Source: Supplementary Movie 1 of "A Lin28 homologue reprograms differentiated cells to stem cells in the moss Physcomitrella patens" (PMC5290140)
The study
The authors work with the moss Physcomitrella patens, in which wounding can make differentiated leaf cells change into chloronema apical stem cells without added hormones. They ask whether PpCSP1, a cold-shock domain protein sharing domains with mammalian Lin28, has any role in this change.

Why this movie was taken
To follow PpCSP1 protein over time and space in a leaf cut from a gametophore (leafy shoot). The line is nPpCSP1-Citrine-3'-UTR #1: Citrine, a yellow fluorescent protein, is fused to PpCSP1 at its own locus, with the native 3'-UTR kept. Left panel: bright field (BF). Right panel: PpCSP1-Citrine fluorescence in greyscale, brighter meaning more signal. The leaf lies under cellophane and solid medium, with continuous white light between exposures. Widefield imaging, 10x objective, one image every 20 min for 72 h after cutting; the printed clock runs from 00:00:00 to 72:00:00 (hours first). Scale bar 50 µm.

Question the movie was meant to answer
Does the PpCSP1-Citrine signal change in the leaf after cutting, where and when, and how does it relate to what individual cells do?

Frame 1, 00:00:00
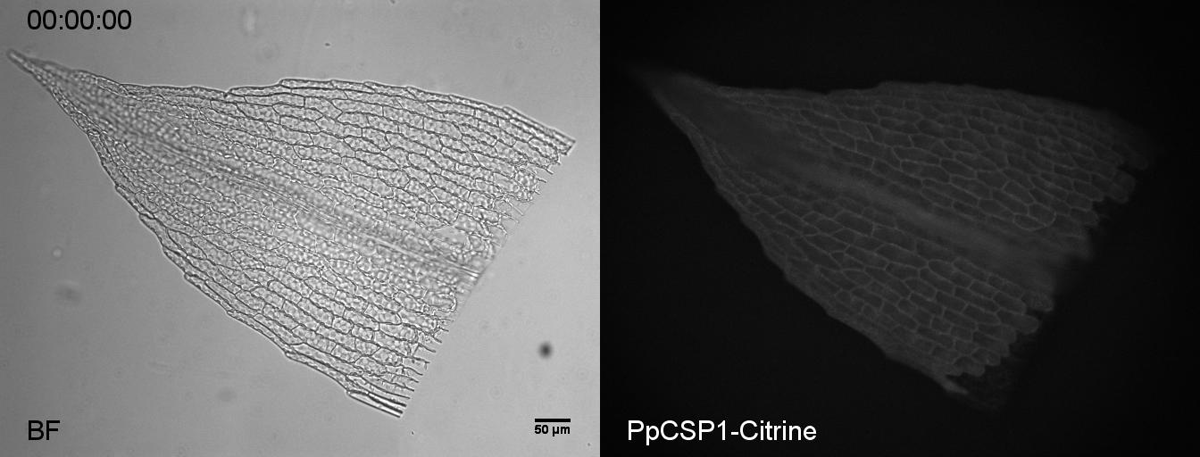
The leaf is a sheet of differentiated moss cells, one layer thick except at the multilayered midrib, which blurs because it lies partly out of focus. Left on the shoot, such cells normally stay non-dividing and photosynthetic. From other work in this moss, cutting lets some of them, mostly those facing the wound, re-enter the cell cycle and grow by tip extension as chloronema apical stem cells. Because Citrine is fused to PpCSP1 at its own locus with the native 3'-UTR, the signal should report protein abundance under near-native control, including regulation through that 3'-UTR.

At clock zero the leaf has just been severed across its broad end, leaving the pointed tip intact. The knife opened one row of cells: bright field shows broken wall stubs along the cut, while the fluorescence stops one step inward, at the rounded ends of cells that kept their contents. These survivors now border the wound. PpCSP1-Citrine is dim and similar from edge to interior, strongest along cell outlines, probably because the large vacuole presses cytoplasm against the wall, though wall or chloroplast autofluorescence could contribute. No cell bulges outward as a filament or shows a fresh division. This is the baseline against which any wound response must be judged.

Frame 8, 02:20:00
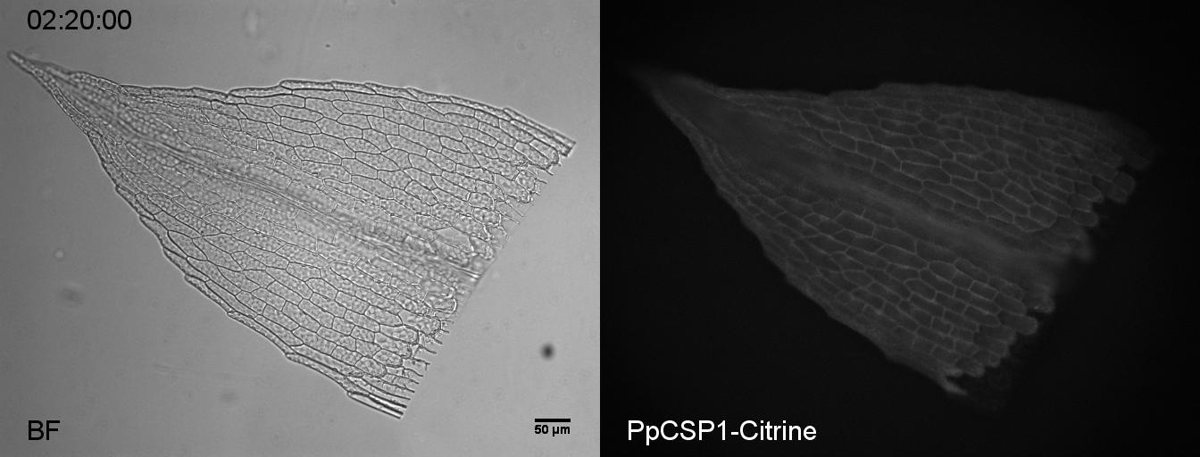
The surviving cells are still in the lag before any visible reprogramming. PpCSP1-Citrine remains dim across the leaf, and the cells bordering the wound do not stand clearly above the interior, so 2 h 20 min after cutting no local build-up of the protein can be resolved. Wound signalling and new transcription have probably begun, but this reporter would miss them until enough fusion protein is made and its Citrine matures.

The wound-edge cells keep their contents and positions behind the broken wall stubs, with no new cross-wall and no filament tip. Some of their end walls look more rounded in bright field, especially beside the midrib. Turgor may be pushing these walls into the space left by the opened neighbours, but walls sharpen across the whole blade as well, so settling focus could explain much of this. The chloroplast texture also softens over the blade; light-driven chloroplast movement is possible, but the same focus change prevents a firm reading.

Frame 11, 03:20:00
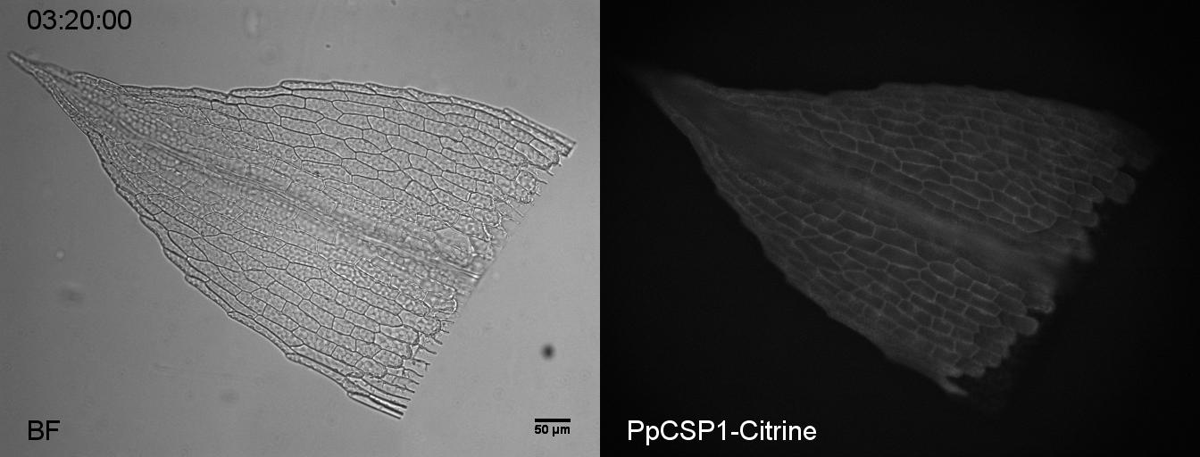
The leaf cells are still in the lag phase, with no visible step toward stem-cell fate between 2 h 20 min and 3 h 20 min. PpCSP1-Citrine stays dim, and cells facing the wound remain comparable to interior cells, so any early induction is still below what this reporter resolves.

The rounded end walls beside the midrib have not advanced further into the opened cells. This argues against early tip growth and fits either a completed turgor bulge or the earlier focus change. The survivors keep their contents and neighbours, and no new cross-wall appears. The chloroplast grain inside cells shifts slightly from one exposure to the next without a lasting direction, so it gives no evidence of organised chloroplast movement toward the wound. Commitment, if it has begun, is probably still at the level of signalling and gene expression.

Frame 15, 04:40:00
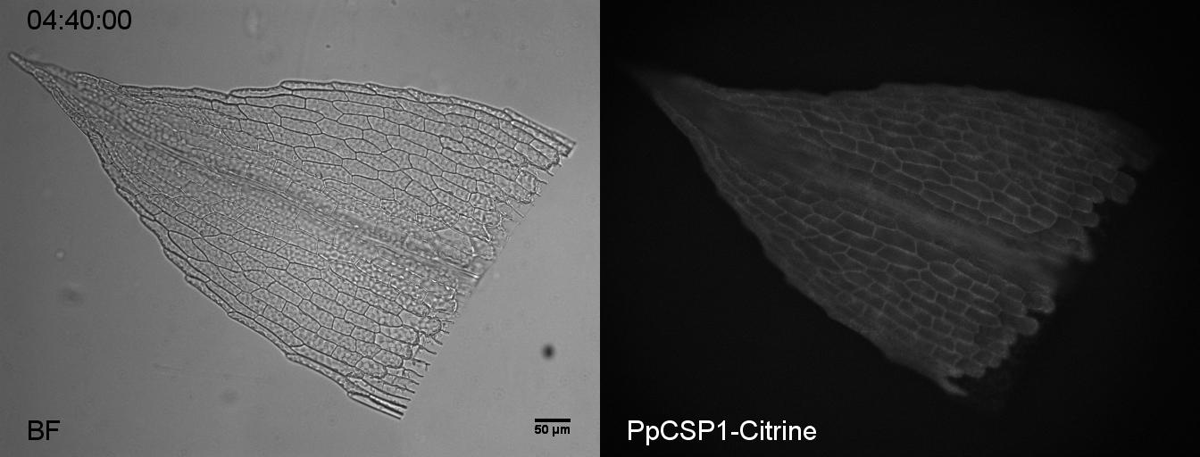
The leaf cells show no visible step toward stem-cell fate by 4 h 40 min, but the wound-facing cells beside the midrib may be starting to respond. Their PpCSP1-Citrine creeps up by about 4 to 10 % since 3 h 20 min, and one or two edge cells near the lower margin do nearly the same, while the interior changes by only about 1 %. The lead is too small to see by eye in single frames, and these tilted cells are still coming into sharper focus, so it is a hint and not yet an induction. The blade as a whole does not fade, which argues against both bleaching and a general loss of the protein.

The wound-edge cells keep their shape, contents and neighbours. Their rounded end walls beside the midrib still have not advanced, which further weakens any reading of early tip growth, and no new cross-wall appears. The chloroplasts shift only slightly, with no lasting bias toward the cut. Any difference between edge and interior cells is probably still mostly at the level of signalling or transcripts, which neither panel reports.

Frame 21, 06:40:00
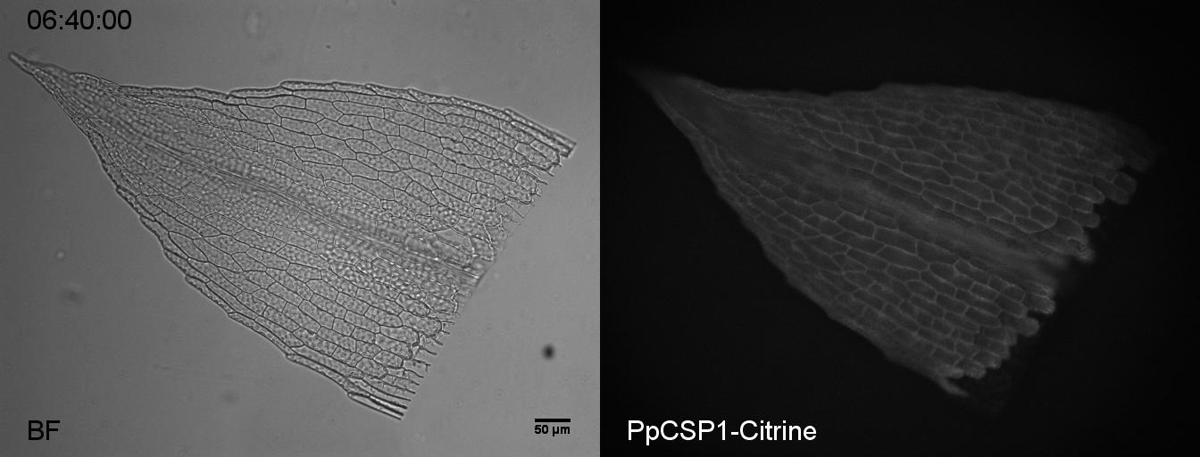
The cells facing the wound may now be accumulating PpCSP1. Between 4 h 40 min and 6 h 40 min, PpCSP1-Citrine rises by about 10 to 20 % in edge cells on both sides of the midrib and in some edge cells near the lower margin. Edge cells near the upper margin gain only a few per cent, no more than the interior. The rise is small but builds from exposure to exposure. Its restriction to part of the edge argues against bleaching or a blade-wide focus change, though sharper focus on tilted cell ends could add to it. If real, it would fit local wound signalling that raises synthesis or stability of the protein, perhaps through its transcript. The reporter alone cannot separate these.

Cell shape has not followed: the wound-facing end walls hold their position behind the broken stubs, with no new cross-wall or growing tip. Any rise in PpCSP1 therefore precedes visible reprogramming, and does not yet show which edge cells will become stem cells. Chloroplasts keep jostling without net movement toward the cut.

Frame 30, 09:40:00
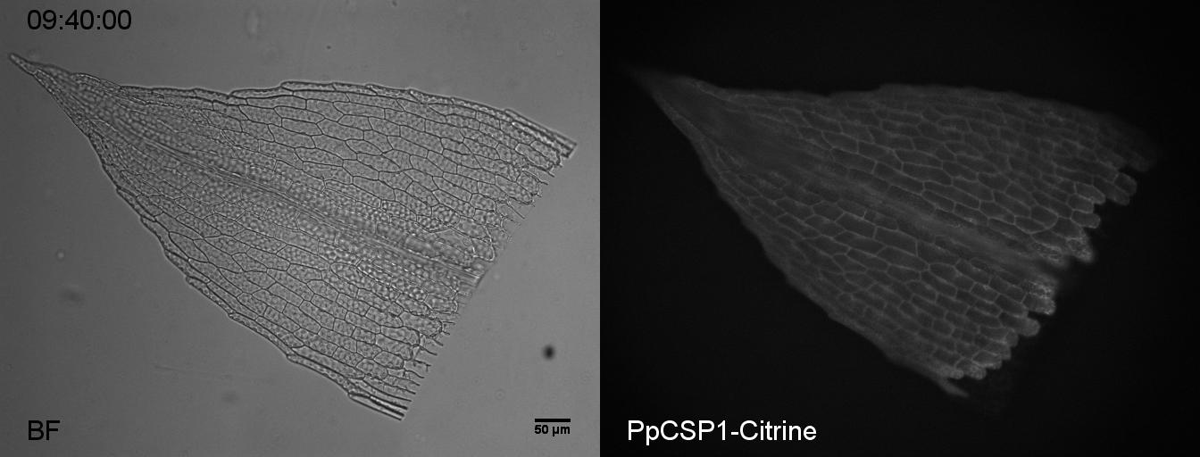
The cells facing the wound are now accumulating PpCSP1, and the tentative rise at 6 h 40 min looks real. PpCSP1-Citrine climbs gradually through the interval. It now stands about 1.6 to 1.9 times its starting level in the edge cells on both flanks of the midrib and, almost as strongly, in those near the lower leaf margin. Edge cells toward the upper margin have gained only about a third. Cells a few rows inward stay dim, so the response follows proximity to the cut and not severing as such, yet it is uneven along the cut.

In the strongest cells the signal forms a mesh around dark, rounded gaps. This is probably cytoplasm threading between chloroplasts, which fits a mainly cytoplasmic protein and argues against wall or chloroplast autofluorescence as the source of the increase. Thicker cytoplasm at the exposed ends could contribute.

The edge cells still show no protruding tip or new cross-wall, so the protein increase precedes visible reprogramming.

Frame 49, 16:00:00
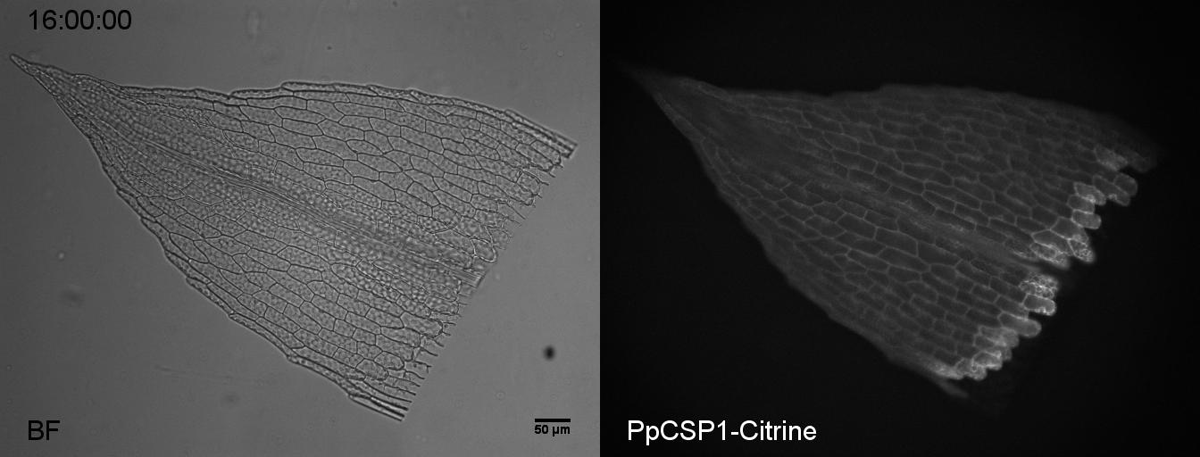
The wound-facing cells have moved from a weak, patchy response to strong PpCSP1 accumulation along most of the cut. PpCSP1-Citrine rises steadily in the same cells that led at 9 h 40 min, beside the midrib, and spreads to later-responding edge cells on both flanks. Cells toward the upper margin lag and stay weaker, so neighbours facing the same wound differ in timing or strength.

The boundary is sharp: signal falls to near baseline within a cell or two of the cut, while the interior barely changes. Sustained synthesis or stabilisation of the protein inside responding cells probably explains this better than free spread of the fusion protein between cells. Losing a living neighbour may be the cue, but the movie cannot identify it. The mesh around presumed chloroplasts sharpens, supporting a largely cytoplasmic pool.

No edge cell has yet extended a tip or visibly divided. Accumulation is therefore broader than any stem-cell fate seen so far, and it cannot yet predict which cells will convert.

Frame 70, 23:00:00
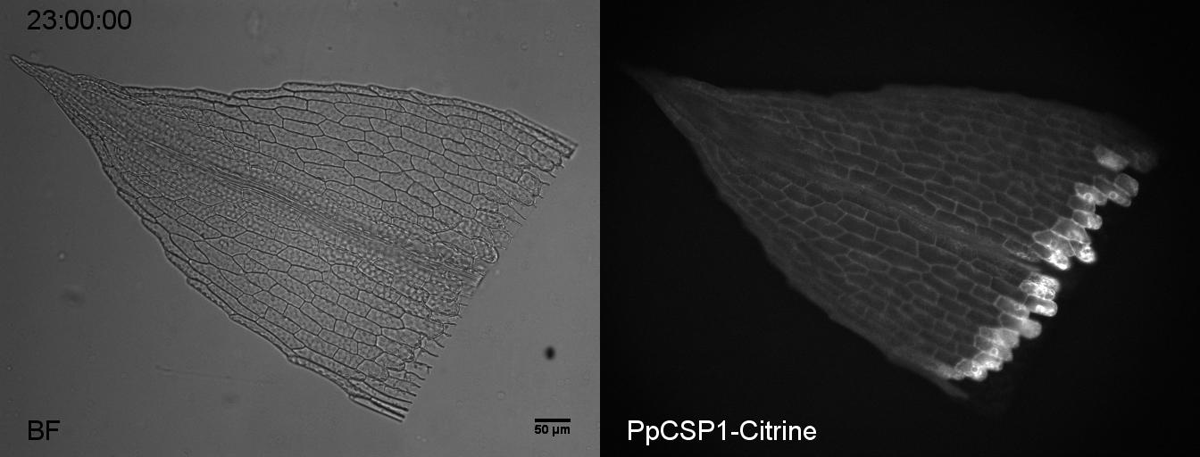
The wound-facing cells keep accumulating PpCSP1, and their cytoplasm is probably reorganising as they do so. PpCSP1-Citrine climbs steadily, by roughly 70 to 90 % over the interval in the leading cells beside the midrib. The laggards toward the upper margin brighten by a similar fraction from a lower level, so some of the earlier unevenness was timing, although levels still differ between neighbours. Some cells just behind the front now respond too: one below the midrib reaches about two and a half times its starting signal. Deeper interior cells stay at baseline, which keeps the response tied to the cut but shows it can reach a second tier.

In several edge cells the signal changes from a thin peripheral mesh to thicker patches, and some form a ring around a dark, rounded centre. The ring may be cytoplasm gathering around a nucleus with little PpCSP1. In isolated moss leaf cells the nucleus enlarges before tip growth (PMC5432521), which fits, but a chloroplast or small vacuole could look similar at this resolution.

No filament tip or clear new cross-wall has appeared, so high PpCSP1 still precedes visible conversion.

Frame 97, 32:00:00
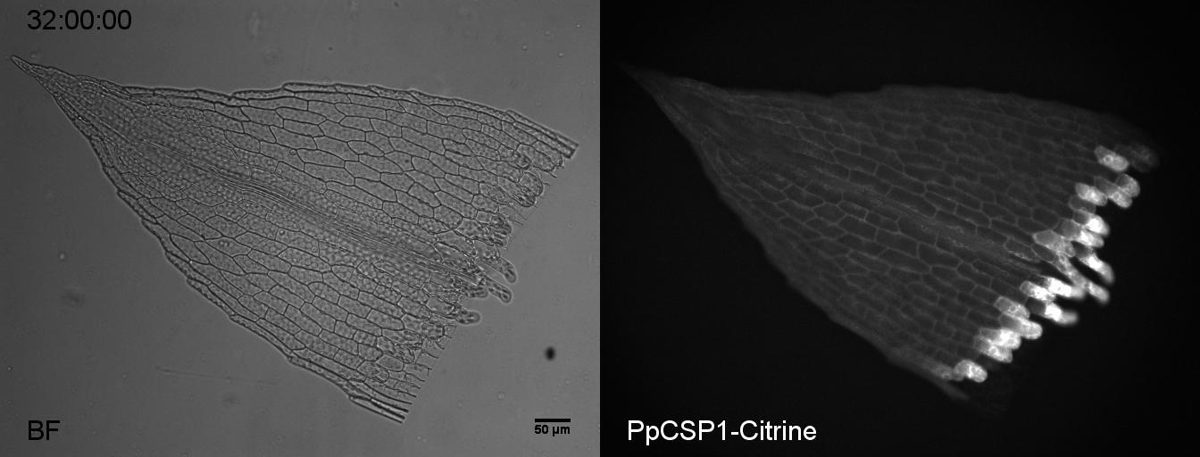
Wound-facing cells are now converting visibly: several break out of the leaf plane as tip-growing filaments, the behaviour expected of chloronema apical stem cells. A cell beside the midrib leads, beginning to lengthen at about 24 h and clearly protruding past the cut by 27 h 20 min. Its tip advances at roughly 10 to 13 µm per hour, then slows to less than half that after about 29 h 20 min. A neighbour and a cell across the midrib start about 3 h later.

PpCSP1 was already high in these cells for many hours, and those across the midrib brighten further just before extending, although cytoplasm thickening at the end could contribute. The protein stays abundant in the outgrowths, reaching their tips, while the leader's body within the leaf dims, as if cytoplasm moves forward with the tip. The interior remains dim. Other bright edge cells, mainly farther from the midrib, have not protruded, so accumulation precedes outgrowth but does not fix its timing. Cell division may accompany the change, but no new cross-wall is resolvable.

Near the lower margin, one bright edge cell loses nearly all its signal between 28 h 40 min and 29 h 40 min, probably through rupture or death, since the loss is abrupt and its neighbours stay bright.

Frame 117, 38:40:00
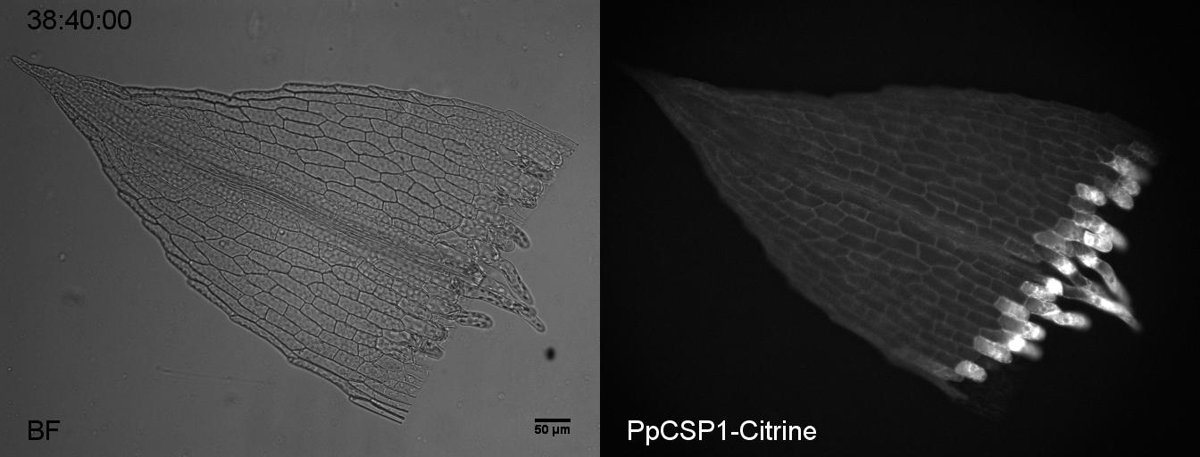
The wound-facing cells that broke out at 32 h are now sustaining tip growth as chloronema-like filaments, and more edge cells are joining them. The leading filament beside the midrib extends fairly steadily, by about 70 µm. A bright filament from just across the midrib matches it, running alongside and partly over it, while the neighbour on the leader's own side gains about 40 µm. Other cells on both flanks protrude, one on the lower flank only near the end, so conversion is staggered.

Several responding cells have probably divided. From 34 h 20 min, one cell near the midrib acquires a straight, sharp PpCSP1-Citrine boundary, with a dark, rounded, possibly nuclear centre behind it. By 38 h 40 min, similar steps separate the filaments on both sides of the midrib from compact, bright bases. Bright field does not confirm cross-walls, and vacuole displacement or overlapping cells could mimic them.

PpCSP1 persists in the growing cells, although darker, probably vacuolar, regions now occupy parts of their shanks. Brief compact brightening in another edge cell may reflect cytoplasm gathering, perhaps for division, or tilting out of plane, not new synthesis. The interior stays dim.

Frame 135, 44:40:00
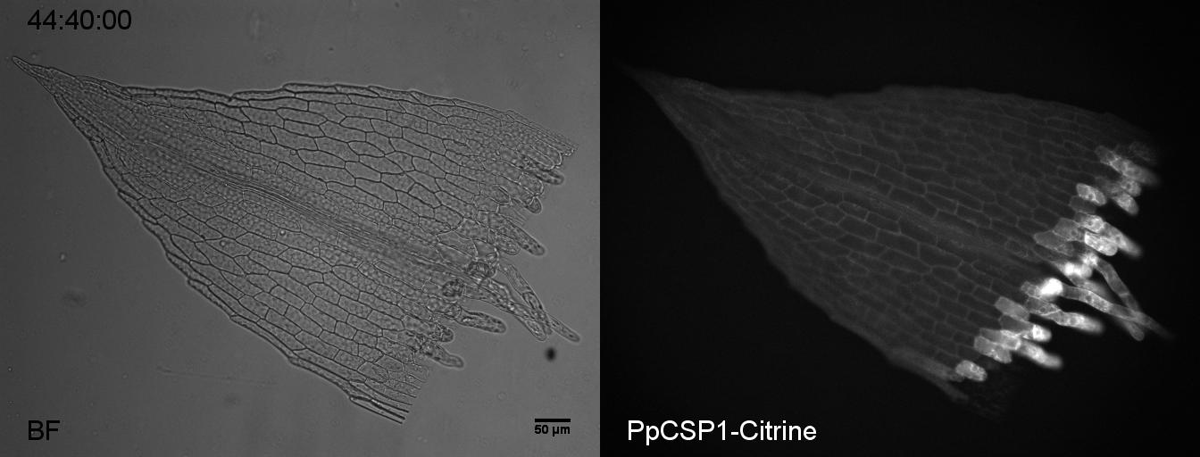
The converted edge cells continue tip growth, but each filament keeps its own pace. The filament that reached farthest at 38 h 40 min barely lengthens, while its neighbour across the midrib advances steadily, crosses it by about 41 h and extends some 75 µm. The neighbour on the upper side adds about 50 µm, and shorter outgrowths on both flanks roughly 20 to 30 µm.

That upper neighbour very probably divides. PpCSP1-Citrine gathers into a compact mid-shank patch that peaks near 42 h, then gives way to a thin transverse line that holds its place and is matched by a line in bright field by 44 h 40 min. Cytoplasm gathering around a dividing nucleus, then a new cross-wall, explains this better than a passing vacuole. The straight boundaries near the midrib have also held for hours. A lower-flank cell that was compact and bright at 38 h 40 min develops a sharp step, then elongates, so such brightening may often accompany division.

PpCSP1 dims along the long filaments while remaining strong in their bases. Growth and vacuole expansion probably dilute it. Edge cells that have stayed in the leaf plane also lose about a fifth of their signal, however, so reduced synthesis, turnover or bleaching may contribute. The interior remains dim and unconverted.

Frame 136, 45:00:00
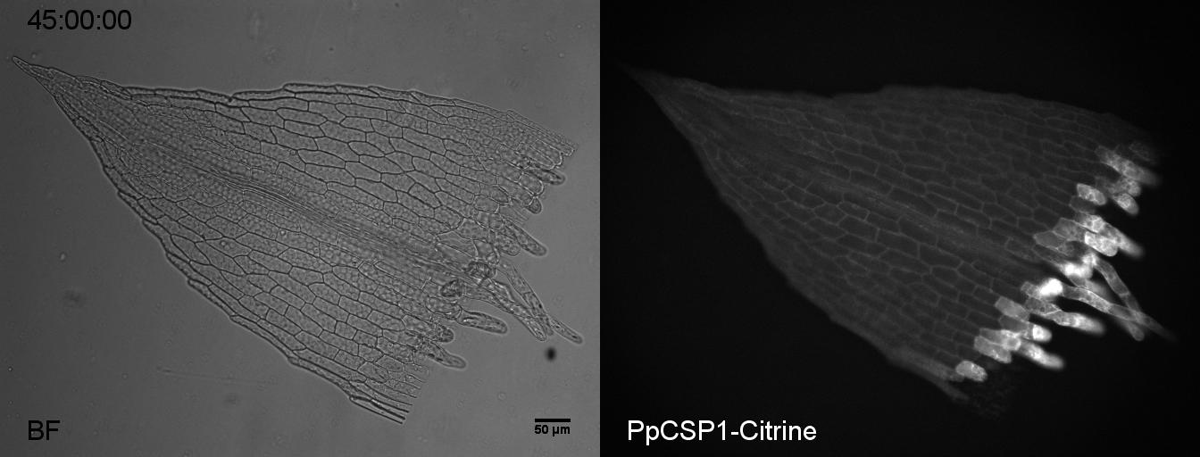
The converted edge cells continue slow tip growth, and nothing new begins in these 20 minutes. The long filament that crossed its neighbour gains only a few micrometres, close to the resolution limit but in line with its earlier pace, while the slowed filament shows no clear advance. Shorter outgrowths on both flanks gain about as little.

Inside the outgrowth just below the midrib, a clear region looks longer and the dark, chloroplast-like bodies lie more along the sides. This probably reflects vacuole and chloroplast rearrangement, though a slight focus change could contribute. The transverse line across the upper neighbour of the slowed filament stays in place in bright field and in PpCSP1-Citrine, which strengthens the case for a cross-wall there.

PpCSP1-Citrine keeps its pattern: strong in the responding cells and filament bases, weaker along the long shanks, and low in the interior. PpCSP1 abundance therefore shows no resolvable change while growth continues.

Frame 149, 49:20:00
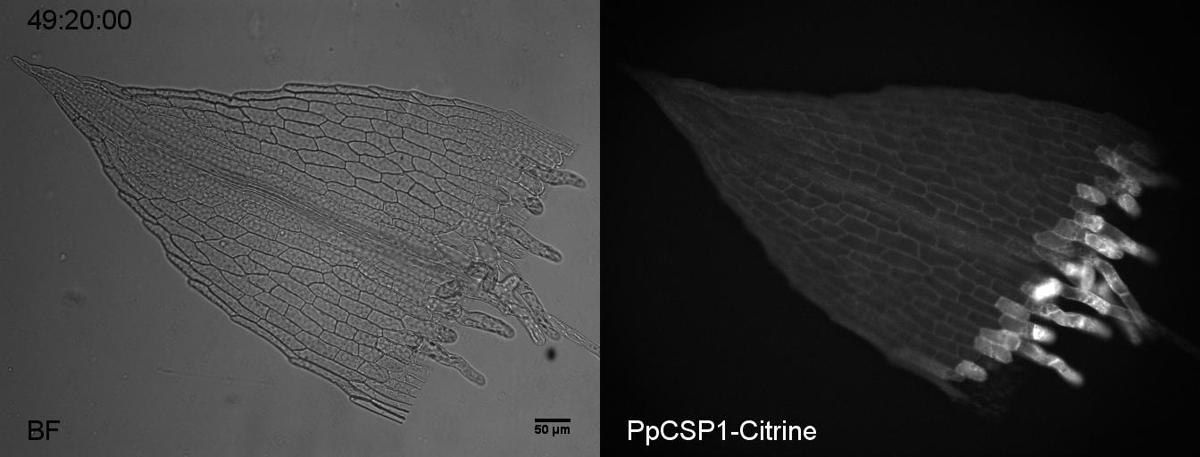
Converted edge cells keep tip-growing, several now very probably divide, and new growing points appear behind a stalled tip. In the outgrowth nearest the lower margin, PpCSP1-Citrine gathers into a compact patch around 47 h 20 min to 48 h, and a sharp oblique line crosses the shank by 48 h 40 min and persists. The next long outgrowth toward the midrib repeats the sequence, with a patch near 46 h 20 min and a transverse line by 48 h 40 min. An upper-flank filament gathers a similar patch from about 48 h 40 min. These transients probably reflect cytoplasmic redistribution at cytokinesis more than new synthesis.

The longest filament advances until its tip leaves the field, while the slowed one remains stalled. Beside the midrib, however, a short, bright outgrowth swells from the stalled filament's base region and another bulge rises, out of focus, probably from its shank. These look like side branches, so growth there probably shifts to new tips, although overlap leaves their exact parents uncertain.

The outgrowth nearest the lower margin lengthens by roughly 40 µm and one near the upper margin by about 30 µm, so late starters are catching up. PpCSP1 is weak in the longest filament's distal shank and slowly fades in edge cells that stayed in plane. Interior cells remain dim and unconverted.

